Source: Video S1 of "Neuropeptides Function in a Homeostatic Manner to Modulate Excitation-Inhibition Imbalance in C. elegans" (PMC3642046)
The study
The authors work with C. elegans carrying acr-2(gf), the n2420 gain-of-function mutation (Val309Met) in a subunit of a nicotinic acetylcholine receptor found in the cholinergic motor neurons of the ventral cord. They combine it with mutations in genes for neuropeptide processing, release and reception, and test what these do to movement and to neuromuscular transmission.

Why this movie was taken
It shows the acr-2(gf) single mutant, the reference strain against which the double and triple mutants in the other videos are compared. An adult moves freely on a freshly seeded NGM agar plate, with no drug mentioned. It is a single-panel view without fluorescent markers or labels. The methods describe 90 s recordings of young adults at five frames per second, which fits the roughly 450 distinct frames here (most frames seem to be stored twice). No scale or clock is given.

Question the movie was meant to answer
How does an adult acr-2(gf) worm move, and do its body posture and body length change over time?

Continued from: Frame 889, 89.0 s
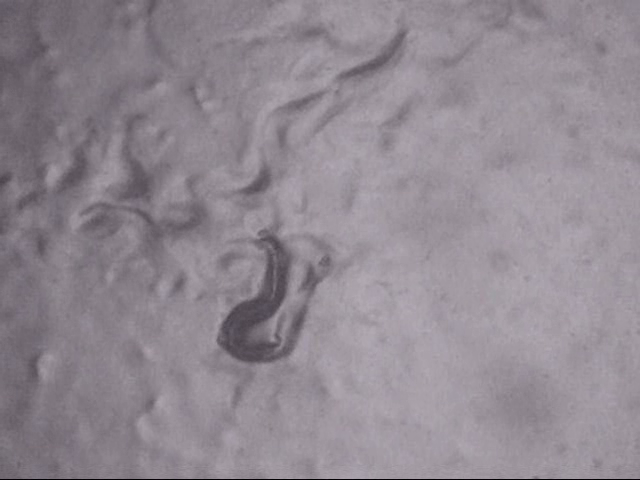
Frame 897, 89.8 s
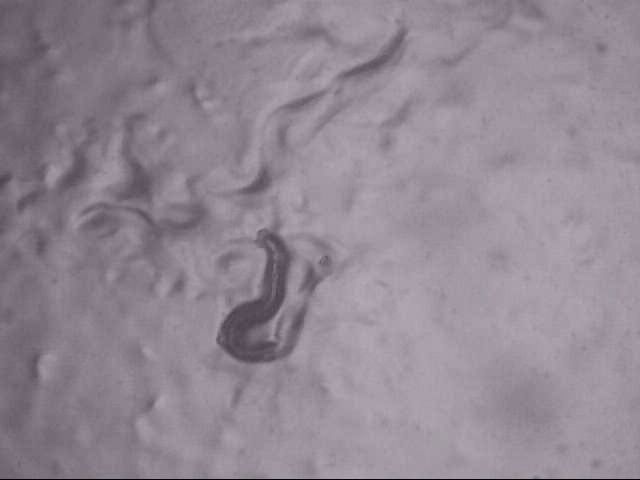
The worm holds the contracted posture it reached by 89.0 s: its head stays withdrawn and ventrally hooked, its tail stays drawn in, and the limbs of the bend remain thick. The contraction has neither reversed within 0.8 s nor turned into crawling. The head tip looks blunter, but the whole image refreshes late in the interval, so that is not firm evidence of change. Muscle on both sides probably remains tense.

The dark inner end also persists, only slightly blunter. It still ends in a point, while the paler limb beyond it keeps its shape and looks like the surrounding tracks, so the point is the tail and the limb an empty groove.

Over the recording, this acr-2(gf) adult crept slowly forward through a bend fixed on the agar for most of the first minute and laid two probable eggs as it did so. Its head then kept bending while the body stayed, and it shortened and thickened at about 74 s and again from 87 s. Posture alone cannot assign this behaviour to ACR-2.

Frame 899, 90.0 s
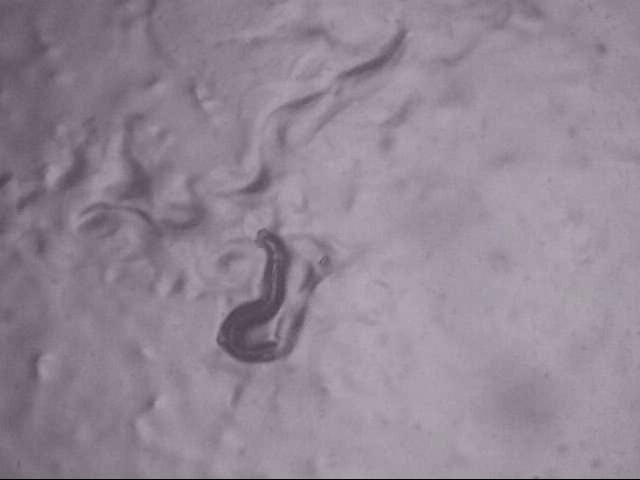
The worm holds its posture over these last 0.2 s: the head stays drawn back with its tip hooked toward the ventral side, and the tail stays drawn in and the bend thick. The contracted state has therefore lasted almost 2 s since about 88.2 s without visible relaxation. Tension in the head and body-wall muscles probably continues, although so short an interval cannot show how it is sustained.

The image refreshes here, so sharper detail is not movement. The dark point inside the bend survives it, and the paler limb beyond still resembles a groove, which supports the tail reading and a real shortening of the body. The small outlined oval beside the tail lies where the outer edge bulged out at 4.8 s. It is therefore probably the egg laid then, now visible because the tapering tail no longer covers it; it is not newly laid. The egg of 22 s also remains in place. No crawling wave begins before the recording ends.

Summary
Cholinergic motor neurons excite body-wall muscle and recruit GABA neurons that relax the opposite side; excess ACR-2 activity disturbs this balance in other work (PMC2787625). This adult coils by 4.8 s and reopens by 17 s. From about 7 to 57 s it slides slowly forward through a bend fixed on the agar, so the bend moves backward along the body. The head limb lengthens and thickens while the tail limb fades to an empty groove. It probably lays two eggs, at about 4.6 and 22 s. Each pops out within 0.4 s on the outer edge of the bend and then stays put as the body slides past. Both leave at a similar distance from the head, near mid-body, so the outer side is ventral and the deep bend dorsal. Head bends alternate throughout, including quick reversals around 47–49 s and 54 s, with a long rest from about 58 to 69 s. At about 74 s, and again from 86.8 s, the head draws back and the body thickens. The first episode fades by about 79 s, the second lasts to the end.

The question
Largely answered for this one worm. Adult acr-2(gf) locomotion here is slow and confined: a hairpin or coil, then forward sliding of roughly 0.4 body lengths in the first minute, and almost no progress later. Posture clearly changes. Body length is much the same at the start and at 56 s, within the uncertainty of the tail, so most apparent lengthening is sliding and uncurling. Shortening is best supported from 86.8 to 88.2 s, when both ends draw in, length falls by about a tenth, and the front limb thickens by about 7%. A similar, milder episode peaks at 74–76 s. Two convulsion-like contractions are therefore likely, though head hooking and the faint tail tip limit the measurement. One worm, without scale or wild type, cannot give convulsion frequency or assign the behaviour to the mutation.

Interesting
Head bends alternate repeatedly while the body makes little or no progress. Head circuits may be spared while ventral-cord coordination fails. The separation is fairly certain, the cause is not. Calcium imaging of head and body muscle in mutant and wild type could test it.

The body thickens and the head draws in twice, about 13 s apart, and in the second episode the tail clearly draws in too. Muscle on both sides probably contracts along much of the body. Confidence is moderate; a short backward slide is the main alternative. Midline tracking at higher magnification, with calcium imaging of dorsal and ventral muscle, would test it.

Two probable eggs are laid within 18 s while the dorsal bend stretches the ventral side. In other work vulval muscles release eggs when adjacent ventral muscle is relatively relaxed (PMC5142809), so the posture may favour laying. Confidence is high for the second egg and fairly high for the first; the link to posture is a guess. Vulval-muscle calcium imaging with egg counts against wild type would help.

